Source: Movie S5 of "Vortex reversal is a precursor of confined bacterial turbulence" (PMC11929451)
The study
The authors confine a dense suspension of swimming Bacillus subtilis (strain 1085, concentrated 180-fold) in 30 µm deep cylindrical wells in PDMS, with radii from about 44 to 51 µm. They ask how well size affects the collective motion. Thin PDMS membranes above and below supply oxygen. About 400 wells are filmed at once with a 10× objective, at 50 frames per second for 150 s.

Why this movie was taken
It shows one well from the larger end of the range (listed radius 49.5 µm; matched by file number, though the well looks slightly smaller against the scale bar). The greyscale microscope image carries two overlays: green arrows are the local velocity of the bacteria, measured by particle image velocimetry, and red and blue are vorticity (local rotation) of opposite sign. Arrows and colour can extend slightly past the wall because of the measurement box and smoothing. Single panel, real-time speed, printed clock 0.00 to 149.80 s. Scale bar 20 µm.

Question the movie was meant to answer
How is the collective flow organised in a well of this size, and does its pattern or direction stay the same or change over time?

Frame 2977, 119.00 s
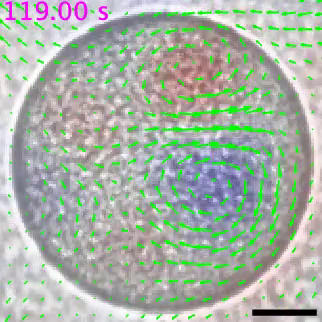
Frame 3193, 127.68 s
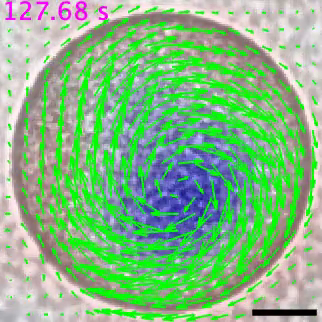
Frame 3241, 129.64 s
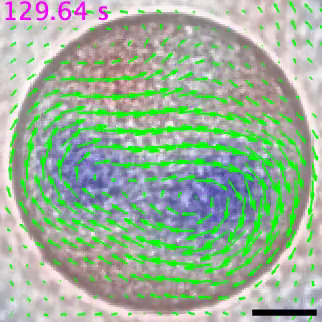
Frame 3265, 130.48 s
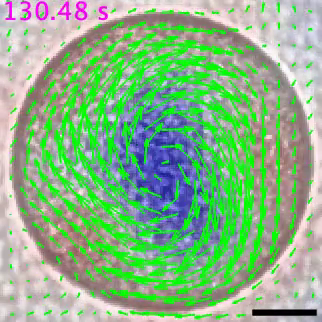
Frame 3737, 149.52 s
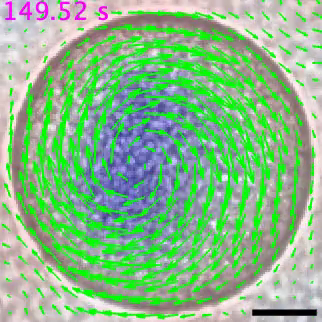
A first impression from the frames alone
Two-lobed lulls and four-swirl states may be one fourfold disturbance on top of different amounts of net rotation. Seen: at 129.64 s the clockwise vortex has two same-sign lobes on one axis and opposite vorticity at both wall sectors across the other axis. My notes treated that opposite vorticity as shear. The layout resembles a four-swirl pattern added to a weakened single vortex. At 98.28 s two same-sign lobes again flank opposite vorticity, just before four alternating swirls with cancelling circulation are noted at 99.4-99.7 s. Inference: the crowd may have one fourfold mode that grows at the expense of the single vortex. It would look like a two-lobed lull while net rotation survives and a four-swirl state when it vanishes. This would link recoveries and reversals in a single picture. Wall shear around an elongated core is the simpler alternative.

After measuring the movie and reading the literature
Four-swirl flow does not grow in most lulls
In one well of swimming bacteria a four-swirl flow comes and goes all the time, and in the 26 lulls where the main vortex weakened without reversing it grew in only 14, never taking up as much as a quarter of the energy the vortex lost.

What counts against my reading comes first. The four-swirl component is somewhat stronger when rotation is weak (26.7 against 21.3), and in a steady well the weak anticorrelation is significant (p=0.007). At rotation crossings it grew in 7 of 10. The simulation control showed a trade-off, but too few cycles for significance. Cause was not tested, and a two-peaked wall-shear model was not fitted.

A dense crowd of swimming bacteria in this well mostly turns as one vortex, with lulls and reversals. The first reader proposed that one fourfold disturbance, growing at the vortex's expense, makes both two-lobed lulls and four-swirl states.

The described pattern is partly there. At 129.64 s the lobes are real, and the fourfold part exceeds axisymmetric wall shear (14.2 against 6.5) in the opposite rotation at the wall. Yet of the four cited lulls only 2 have above-median fourfold flow, and in 0 of 4 does it exceed the two-vortex part. All 4 cited four-swirl times are confirmed (10 of 536 frames). They need weak net rotation, rare high fourfold flow and little two-vortex flow together.

The growth claim fails in most events. In 26 same-sign lulls the fourfold part grew in 14, and never by a quarter of the energy the vortex lost; the net figure is 1.2%, or about 4% by a second definition. The other three experimental wells behave alike in lulls: 19 of 36, 3 of 6, 8 of 13. The modest excess at weak rotation is shared by modes 1 to 4 (ratios 1.38, 1.25, 1.30, 1.25), so it is not specifically fourfold. Two events do look as the reader described, at 129 s and 98-99.7 s; the second turns smoothly into a four-swirl state, though the fourfold part first grew while rotation grew too.

So superposition is supported and growth at the vortex's expense is not, for this well. I put 65% on a fluctuating component mostly unmasked when rotation is weak. Active fluids do not conserve energy, so some coupling is not excluded.

The nearest paper is the source itself: it sums modes 0, 1 and 2, explains reversals and four-vortex states with them, and plots the fourfold amplitude against rotation for theory and simulation. I found no such plot for this experimental well, so only a modest measurement remains. The file is most likely Movie S3, the 46.7 um reversing well, not the turbulent one: its rotation trace and scale bar agree.

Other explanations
1. One fourfold mode growing at the vortex's expense (about 10% as the main account). For: the two events above; same leading n=2 radial shape at low and high |A0| (0.998). Against: 14 of 26; n=2 below n=1 in 21 of 26 lulls at the minimum; the shape overlap is 0.999 in small well sm02, so after PIV smoothing it is not specific.

2. The paper's n=0, 1, 2 interaction, blurred by noise (about 20%, and compatible with the best account). For: A1 exceeds A2 in about 80% of frames, and rho(|A0|,A1) is -0.198, p<0.001; at crossings n=1 gains 8.6% of the n=0 drop against 0.7% for n=2. Against: rho(A1,A2) is -0.107, inside surrogates, and n=2 is not significantly phase-locked to n=1 squared.

3. Elongated vortex with wall shear (about 5% for 129.64 s). A synthetic no-slip ellipse needs aspect ratio about 2.5 for the observed A2/|A0| of 0.47, and wall vorticity on its short axis weakens with elongation. It has one peak by construction; a two-peaked shear model was not fitted. It suffices for strong-spin frames (median A2/|A0| 0.13, aspect below 1.5), and is itself n=0 plus n=2.

4. PIV smoothing and colour decoding: limits radial detail and leaks flow past the wall, but cannot create the time pattern, since n=0 reproduces Fig. 1F.

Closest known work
Nearest: PMC11929451 (source, opened). Same: superposition of low angular modes, four vortices as n=2, reversal as three-mode interaction, |A2| against C in theory and simulation. Left as new: only the experimental n=0 against n=2 measurement in the 46.7 um well and its lull counts. PMC6203773 (opened by keyword): B. subtilis vortex lattices around pillars, cites single vortices in chambers; no such decomposition in the passages returned. PMC12541401 (opened by keyword): E. coli droplets organised by oxygen; different mechanism. arXiv 2304.03306, cited in the SI, not accessible here.

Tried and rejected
Weak control: the same pipeline on the simulation movie sm06 gives rho(|A0|,A2) -0.57 and rho(A1,A2) -0.58, but the first lies inside its own surrogate range (-0.80 to 0.84) because few cycles are covered. It shows the trade-off by eye but does not prove sensitivity. In sm07, probably the paper's four-vortex well with published n=1/n=2 antiphase over 8 s, I get only rho(A1,A2) -0.102 over 150 s, inside surrogates, so the pipeline or whole-movie correlation may miss brief exchange.
Other tests: lead-lag, no clear lead within 2.8 s; phase locking of n=2 to n=1 squared, absent in main, above surrogates in sm04 (0.30 against 0.19); automatic minima averaged over 5 frames, A2 at the 73rd (lulls) and 92nd (crossings) surrogate percentile.
Not done: fit of a two-peaked wall-shear model; statistics on n=2 orientation from lulls to four-swirl states beyond 5 episodes inspected. Limits: 0.28 s sampling, colour-derived vorticity, one reversing well, no multiple-test correction.

